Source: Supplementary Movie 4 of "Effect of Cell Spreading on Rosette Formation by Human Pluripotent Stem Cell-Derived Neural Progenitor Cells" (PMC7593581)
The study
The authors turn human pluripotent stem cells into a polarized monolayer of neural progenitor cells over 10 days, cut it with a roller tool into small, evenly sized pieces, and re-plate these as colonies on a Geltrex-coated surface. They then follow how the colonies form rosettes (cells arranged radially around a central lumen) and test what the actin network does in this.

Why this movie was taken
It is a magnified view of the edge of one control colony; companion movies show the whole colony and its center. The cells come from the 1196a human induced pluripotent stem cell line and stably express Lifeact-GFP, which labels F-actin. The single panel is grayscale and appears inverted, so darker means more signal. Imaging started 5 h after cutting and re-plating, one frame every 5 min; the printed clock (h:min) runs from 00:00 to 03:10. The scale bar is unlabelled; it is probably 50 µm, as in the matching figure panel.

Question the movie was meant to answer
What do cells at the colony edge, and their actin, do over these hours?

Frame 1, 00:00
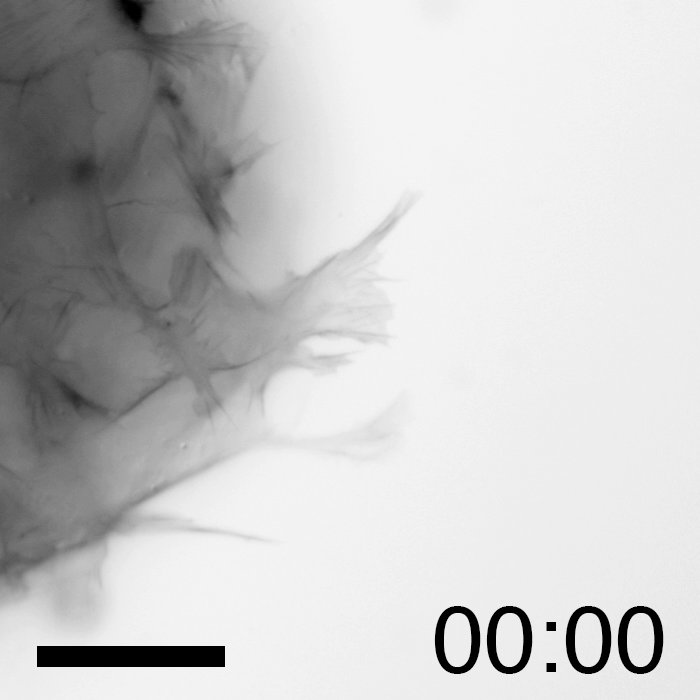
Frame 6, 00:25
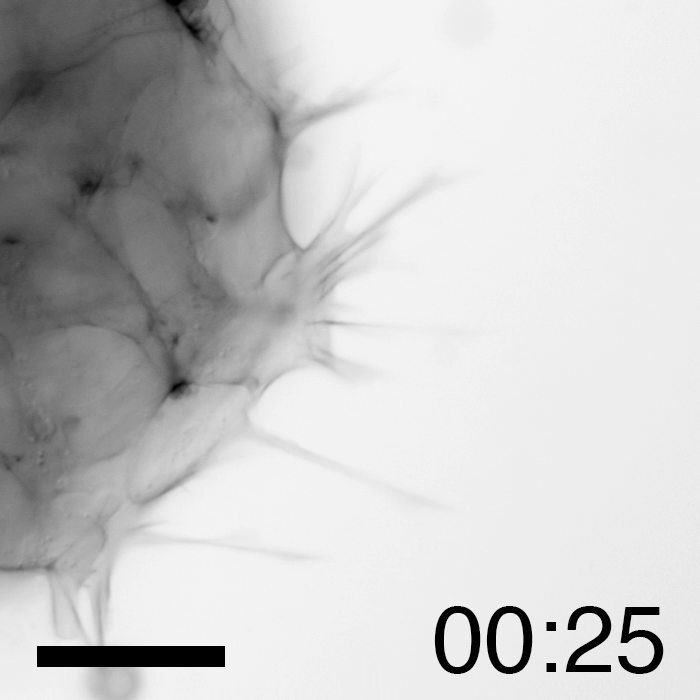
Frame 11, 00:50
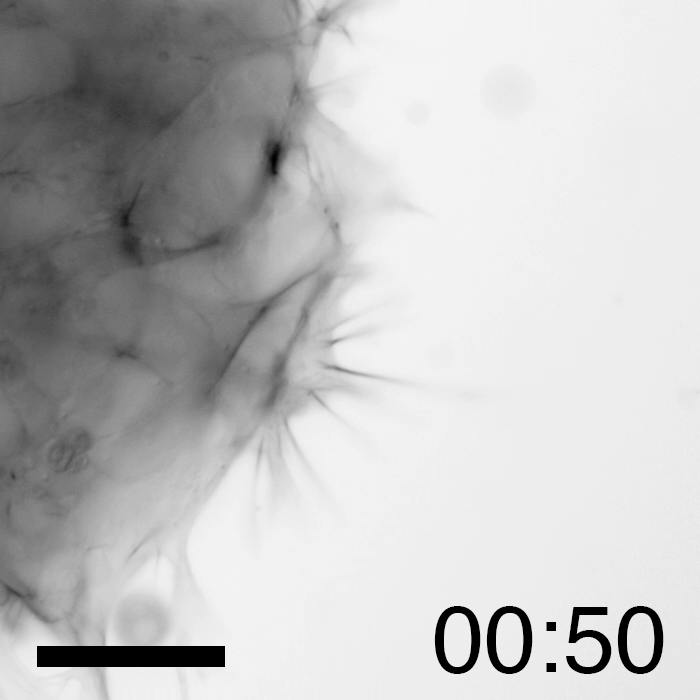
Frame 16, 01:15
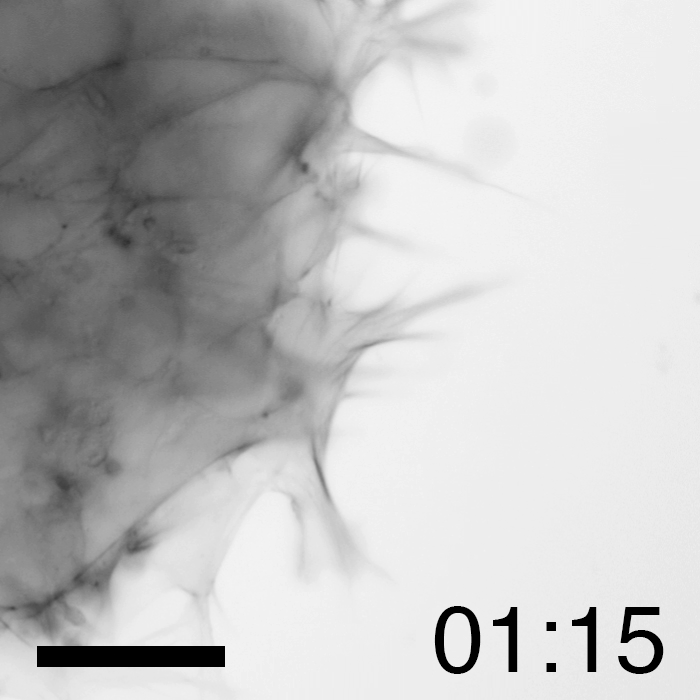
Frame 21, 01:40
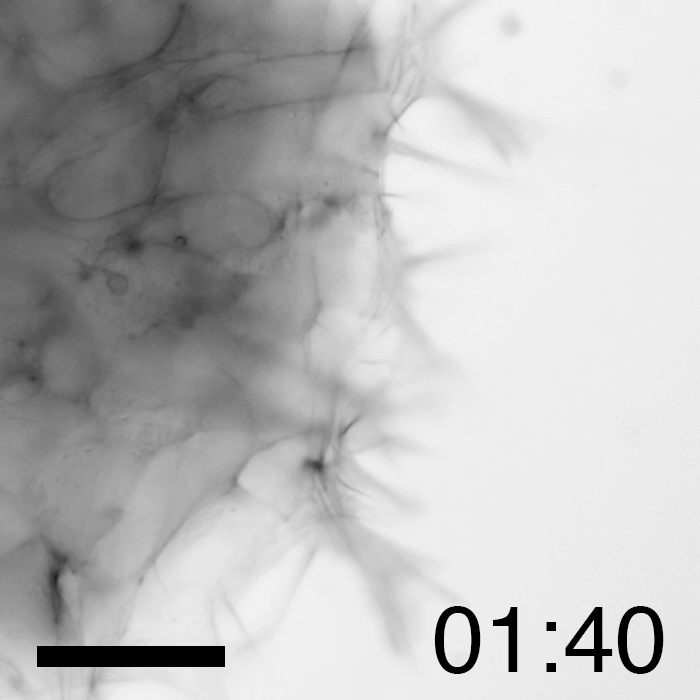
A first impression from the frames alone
A radiating actin aster condenses into a bulb that then travels rapidly inward, like a cell withdrawing a spread foot. At 00:05-00:10 F-actin bundles radiate from one point among the cells. By 00:25 they have condensed into a dense spot at nearly the same place. At 00:30 the spot is a round bulb on a tapered strand, and it is farther inside the colony at 00:35; by 00:40 only one focus is obvious near the inner end. By eye from the sheets, successive positions differ by roughly 13-20 µm per 5 min (if the bar is 50 µm), much more than nearby landmarks move. Note 2 read this as two junctional foci drawn together by a shortening border. A bulb on a tapering strand could instead be one cell pulling in a basal foot or trailing process, close in time to the loss of the faint lower process at the margin. If so, some progenitors hold hidden feet among or under their neighbours and withdraw them as the colony reorganizes. That the successive spots are the same structure is inferred from 5-min frames.

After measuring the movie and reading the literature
Two actin spots approach along a shortening strand
In one event in one human neural progenitor colony, two dense actin spots joined by a strand appeared to come together within about ten minutes, but a focus change just before and the single actin label cannot show whether one cell withdrew a foot, a shared cell border shortened, or different structures came into view.

This is one event in one colony, carried by three frames. The tests that would decide it (membrane label in single cells, a junction or myosin marker, z-stacks, faster frames, laser cutting) cannot be run on this movie.

Near the colony rim, Lifeact bundles meet at one point in the early frames. A very dense spot follows at 00:25, what looks like a bulb on a strand at 00:30, and a smaller spot farther in at 00:35. The steps are 13.1 and 14.3 µm. Neighbouring patches moved a median of 3.5 and 2.3 µm, although a tenth moved more than 12.3 and 9.1 µm.

Two corrections matter. First, the strand has a second spot at its inner end, which moves outward, toward the rim. The gap goes 59, 49, 27 µm from 00:25 to 00:35 while the strand darkens, and the surrounding tissue does not compact along that line. The outer spot is then lost; the single focus at 00:40 is the inner one. Second, the condensation of the aster cannot be taken as a biological change: three pieces of stuck debris come into focus between 00:00 and 00:30, so the focal plane was moving.

Several measurements weaken any tracking story. A dot already lies at 00:25 where the bulb appears at 00:30. Match scores are no better than for unrelated places. Matching does not recover the inner spot from 00:25 to 00:30, nor the outer spot after 00:35, and my earlier count of a single line leaving the bulb changes with the settings. At 00:35 most settings show several lines meeting at the outer spot.

My best reading, about 48%, is a shared border shortening between two junctional foci. Different structures appearing in turn, helped by refocusing, gets about 28%, and one cell withdrawing a foot about 22%. The approach of two spots is seen; cause, cell identity and apical or basal position are untested.

None of three other movies gives an independent repeat: two are the same colony and one is too coarse. The paper reports edge retraction and apical constriction into actin foci, but not this event, and its edge panel ends at 00:20. Process withdrawal by human neuroepithelial cells is known in mitosis, and actin remodelling at cell vertices in apical constriction is also known. What would remain new, withdrawal outside mitosis, is not supported enough to claim.

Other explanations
(1) About 28%: different structures appearing in turn, helped by the focus shift. For: debris sharpening through frame 7, the dot already at the frame-7 bulb site in frame 6, matching scores no better than unrelated ones, two failed links. Against: both outer links return on backward matching; in frames 7-8 two of three debris pieces keep their sharpness, yet the separation falls from 49 to 27 µm.
(2) About 22%: one cell withdraws a spread foot or trailing process (the reader's reading). For: bundles, then a bulb on a tapering strand in frame 7; the outer end moves faster than the inner. Against: the inner spot moves outward too; the bulb is lost before reaching it; several lines meet the outer spot in frame 8 at most settings; no cell body is identifiable; the aster phase falls in the focus shift. The link to the lost marginal process is timing only. Mitotic withdrawal (PMC5290330): no clear rounding and division in frames 7-22.
(3) About 2%: late cytokinetic bridge or dying-cell fragment. The ends approach rather than separate; no fragmentation seen in frames 7-10.

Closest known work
PMC5290330 (passages opened), nearest for the reader's reading: human neuroepithelial cells, 40/40 mitotic cells retract the basal process and non-mitotic labelled cells never did; also in iPSC organoids. Same: a progenitor withdrawing a process. Differs: single-cell GFP, tied to mitosis, slow shortening. Left as new only if the reader is right: withdrawal outside mitosis.
PMC7593581 (source, passages opened): apical constriction into Lifeact foci and edge retraction; does not single out approaching spots. 
PMC12448316 (passages opened), nearest for junctions: constitutively active Mrtfa in Xenopus ectoderm drives apical constriction with F-actin and Tricellulin spreading from tricellular to bicellular junctions. Differs: overexpression, frog, no two-spot approach in the passages read.
PMC5653239 (passages opened): chick neuronal delamination, actomyosin constriction of the apical end-foot, then process withdrawal. Differs: apical, newborn neurons.
PMC8995095 (passages opened): sub-apical lateral protrusions, mostly 2-3 µm, up to 7 µm, mostly 40-80 nm/s. Speed here is similar (about 45 nm/s); the strand is several times longer.

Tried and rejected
Template identity test: not discriminating. Single-ray count as evidence for a free end: withdrawn, depends on radius and threshold. Frame-9 separation: withdrawn. Statement that neighbours moved at most 4 µm: withdrawn. Pair-closing null: positive control failed, so not counted. Automatic search in Movie 3: swamped by false matches. High/mid-frequency focus ratio: only suggestive, replaced by stuck debris. Division: none clear. Second strand-and-bulb in later frames of Movies 3 and 5: none clear by eye.

